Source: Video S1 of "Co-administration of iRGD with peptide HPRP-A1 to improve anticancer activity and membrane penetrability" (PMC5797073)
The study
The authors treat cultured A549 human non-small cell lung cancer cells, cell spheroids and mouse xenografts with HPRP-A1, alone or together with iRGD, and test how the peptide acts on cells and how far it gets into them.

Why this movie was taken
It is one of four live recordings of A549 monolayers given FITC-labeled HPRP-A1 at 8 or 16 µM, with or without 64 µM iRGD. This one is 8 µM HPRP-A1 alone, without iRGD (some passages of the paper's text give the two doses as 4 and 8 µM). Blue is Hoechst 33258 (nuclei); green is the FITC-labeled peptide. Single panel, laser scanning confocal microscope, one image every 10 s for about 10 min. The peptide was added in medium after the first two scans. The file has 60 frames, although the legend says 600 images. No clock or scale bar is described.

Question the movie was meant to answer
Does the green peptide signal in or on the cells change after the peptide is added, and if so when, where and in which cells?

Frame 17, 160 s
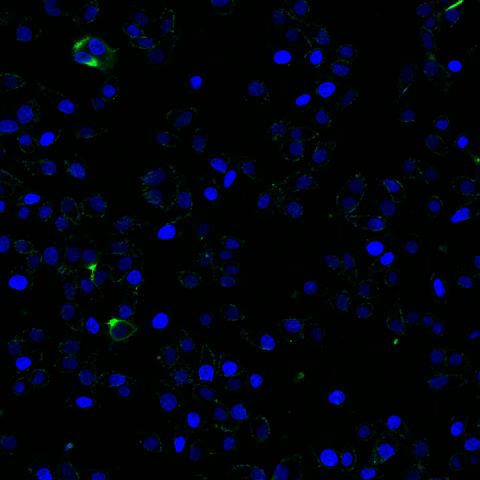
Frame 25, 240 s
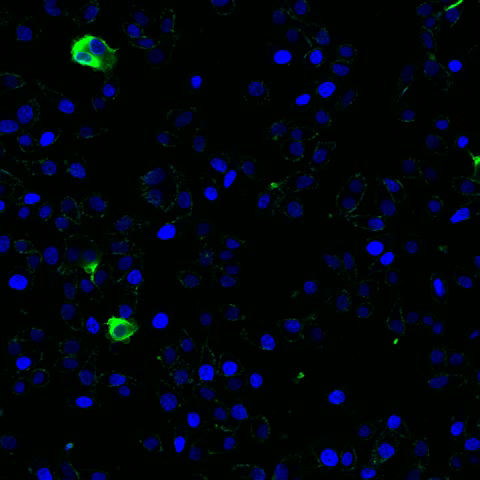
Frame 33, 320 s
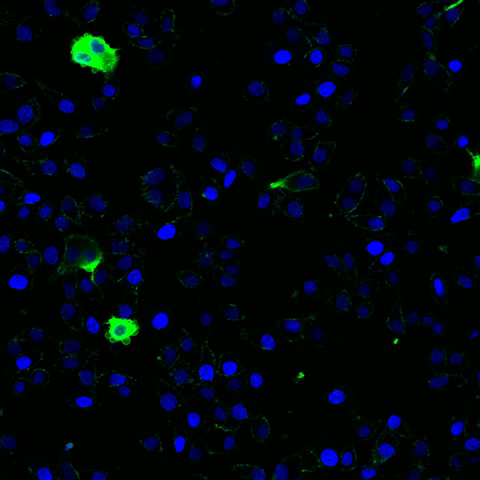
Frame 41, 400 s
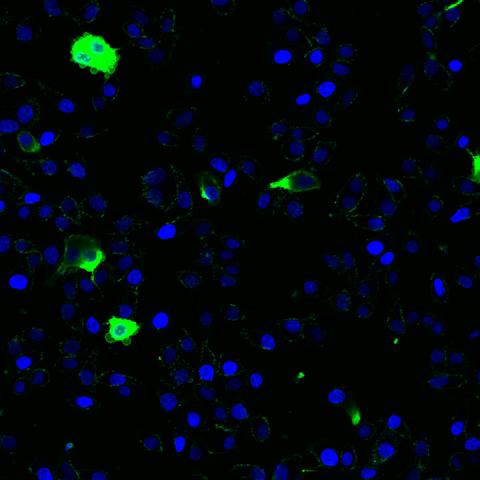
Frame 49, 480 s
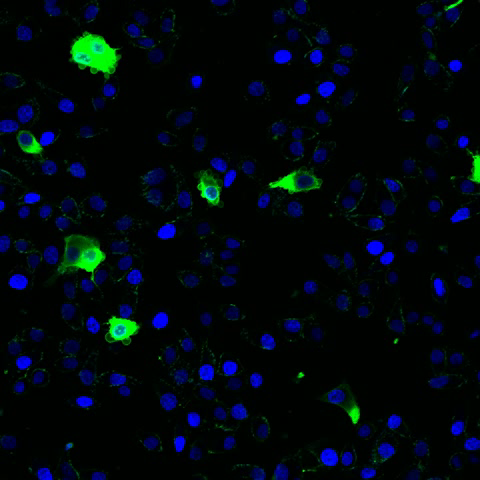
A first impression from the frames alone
Peptide crosses single cells as a slow front and leaves gradients that last for minutes. Seen: in the elongated cell FITC starts at the tip (about 130-140 s), and dense signal reaches the nuclear region only around 400-480 s. In the lower-right cell it is still concentrated in the process at 590 s, more than 4 min after first appearing. The left pair keeps one half brighter from about 280 s to 560 s. Known: a free short peptide should even out across a cytoplasm within seconds to tens of seconds. Inference: peptide is strongly trapped by binding, or a zone of newly damaged membrane moves along the cell. A self-propagating front would mean that binding makes the adjacent membrane easier to bind.

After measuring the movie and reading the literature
Peptide fills punctured cells slowly from one end
In 5 of 7 measurable lung cancer cells in this movie, a cell-killing peptide first appears at one side and takes about two to four minutes to fill the cell, which suggests that the cell holds on to it, but whether the damage also travels along the cell was not tested.

First, the limits. Two tests would settle the mechanism, bleaching the dense zone and adding an inert dye, and neither can be run on these files. The test I could run went against my first reading, a fixed hole: uptake accelerates in 6 of 7 measurable cells of this movie and 12 of 12 in Video S2, though in only 25 of 37 in S3 and 6 of 29 in S4.

The observation itself holds. Five of 7 measurable cells fill from one side over at least 60 s, and all 7 take at least 100 s. In the elongated cell a spot appears at the left tip by 140 s and a dense zone moves at about 0.09 px/s, reaching the nucleus by about 470 s. In the lower-right cell only 201 of 533 pixels are bright by 570 s. The left pair stays one-sided to about 560 s. Frames are distinct and drift is small, though clipping sharpens the edge.

The first reader's single front is incomplete. A faint signal runs ahead of the dense zone in two of the three cells, and later spots appear away from the front in the lower-right cell and in cells of S2 and S3.

My reading is a local breach whose entry area grows or multiplies, with peptide held where it entered. The local start is seen; holding is inferred from gradients that last minutes; growth is inferred from accelerating uptake. A self-propagating damage front remains possible: fronts fit a straight line better in 5 of 6 cells, but a supply-limited front can be straight too, and the lower-right cell's axis favours square-root.

Nuclear Hoechst falls before nuclear green rises in 5 of 8 nuclei, faster than 95% of 98 unlabelled nuclei, but 3 of 8 do not and one control fell faster still. It is a lead, not evidence of whole-cell leakage.

One-sided slow filling repeats in a minority of cells in the other movies: 3 of 12, 13 of 41 and 6 of 44. With one movie per condition, no dose effect is claimed.

Fig. 5A shows partly filled cells, but the paper reports only field timing and brightness; the supplement adds nothing. The nearest paper opened, histatin-5 in Candida, already shows entry from one membrane site, there with rapid spread. What remains new is the slow, one-sided, accelerating filling in a cancer cell line, a new case of a known kind.

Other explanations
1. A single self-propagating zone of membrane damage: about 20%. For: main-movie fronts fit linear better than square-root in 5 of 6 fitted cells and square-root in none (one tie); S2 4 of 5, S3 19 of 20, S4 12 of 20 with 7 square-root; uptake accelerates (6 of 7). Against: a supply-limited or accelerating trapping front is also linear, so shape does not decide; later entry spots lie away from the front in the cells inspected; the axis fit of the lower-right cell favours square-root (0.994 against 0.927 at G 60).

2. Fixed local leak plus trapping alone: about 15%. For: the lower-right cell (ratio 0.91; 9.2, 9.0, 9.1, then 5.7-8.2 thousand units per 30 s). Against: 6 of 7 main cells and 12 of 12 S2 cells accelerate.

3. Several breaches merging with no strong retention: about 10%. For: multiple sites. Against: one-sided gradients persist for minutes within cells.

4. Thickness, focus or display artefact: about 5%. Drift is small and regions dark for minutes later reach clipping; clipping does distort front sharpness.

5. The left pair is two cells: about 35% for that cell alone; not decidable.

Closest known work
NEAREST: PMC2568956 (opened, passages). FITC-histatin-5 enters Candida from one restricted membrane site, with propidium iodide at the same site. Same: local breach followed live with a FITC peptide. Differs: yeast; rapid spread to uniformity; never more than one site. Left as new here: a mammalian cancer cell, minutes-long one-sided filling (5 of 7 main-movie cells), accelerating uptake and later extra sites.

PMC6338858 (opened, passages): LL-37 floods E. coli and stays bound after rinsing. Same: strong intracellular retention. Differs: bacteria; no slow front in the passages read.

PMC4583266 (opened, passages): FITC-HPRP-A1 in HeLa, confocal every 30 s to 180 s, entry by membrane damage. Same peptide; no within-cell front in the passages read; its figure was not seen.

PMC5333355 (opened, passages): FITC-PuroA at the Candida nucleus within 30 s, before PI entry; contrasting order.

PMC6298785 (abstract opening only): E. coli absorb and retain LL-37. PMC11292251 (abstract opening only): Rh-R9 floods E. coli after calcein leakage.

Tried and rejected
Fixed leak as the general explanation: rejected after a check (6 of 7 accelerate); it had rested on one cell. Front shape as a test of mechanism: fits lean linear but cannot separate the models. Hoechst in the lower-right cell as proof that the nucleus responds before any peptide arrives: withdrawn, since its level at 400 s is within the control range. Hoechst in S2: not used, because 25 unlabelled nuclei there also fall to a median 0.75 by 300 s. Radial fits and site counts in a check are automatic and rough. A check square-root R2 values: code error. Crops in checks missed or only partly covered the cells and were redone; control nuclei hand-picked in a check missed nuclei.

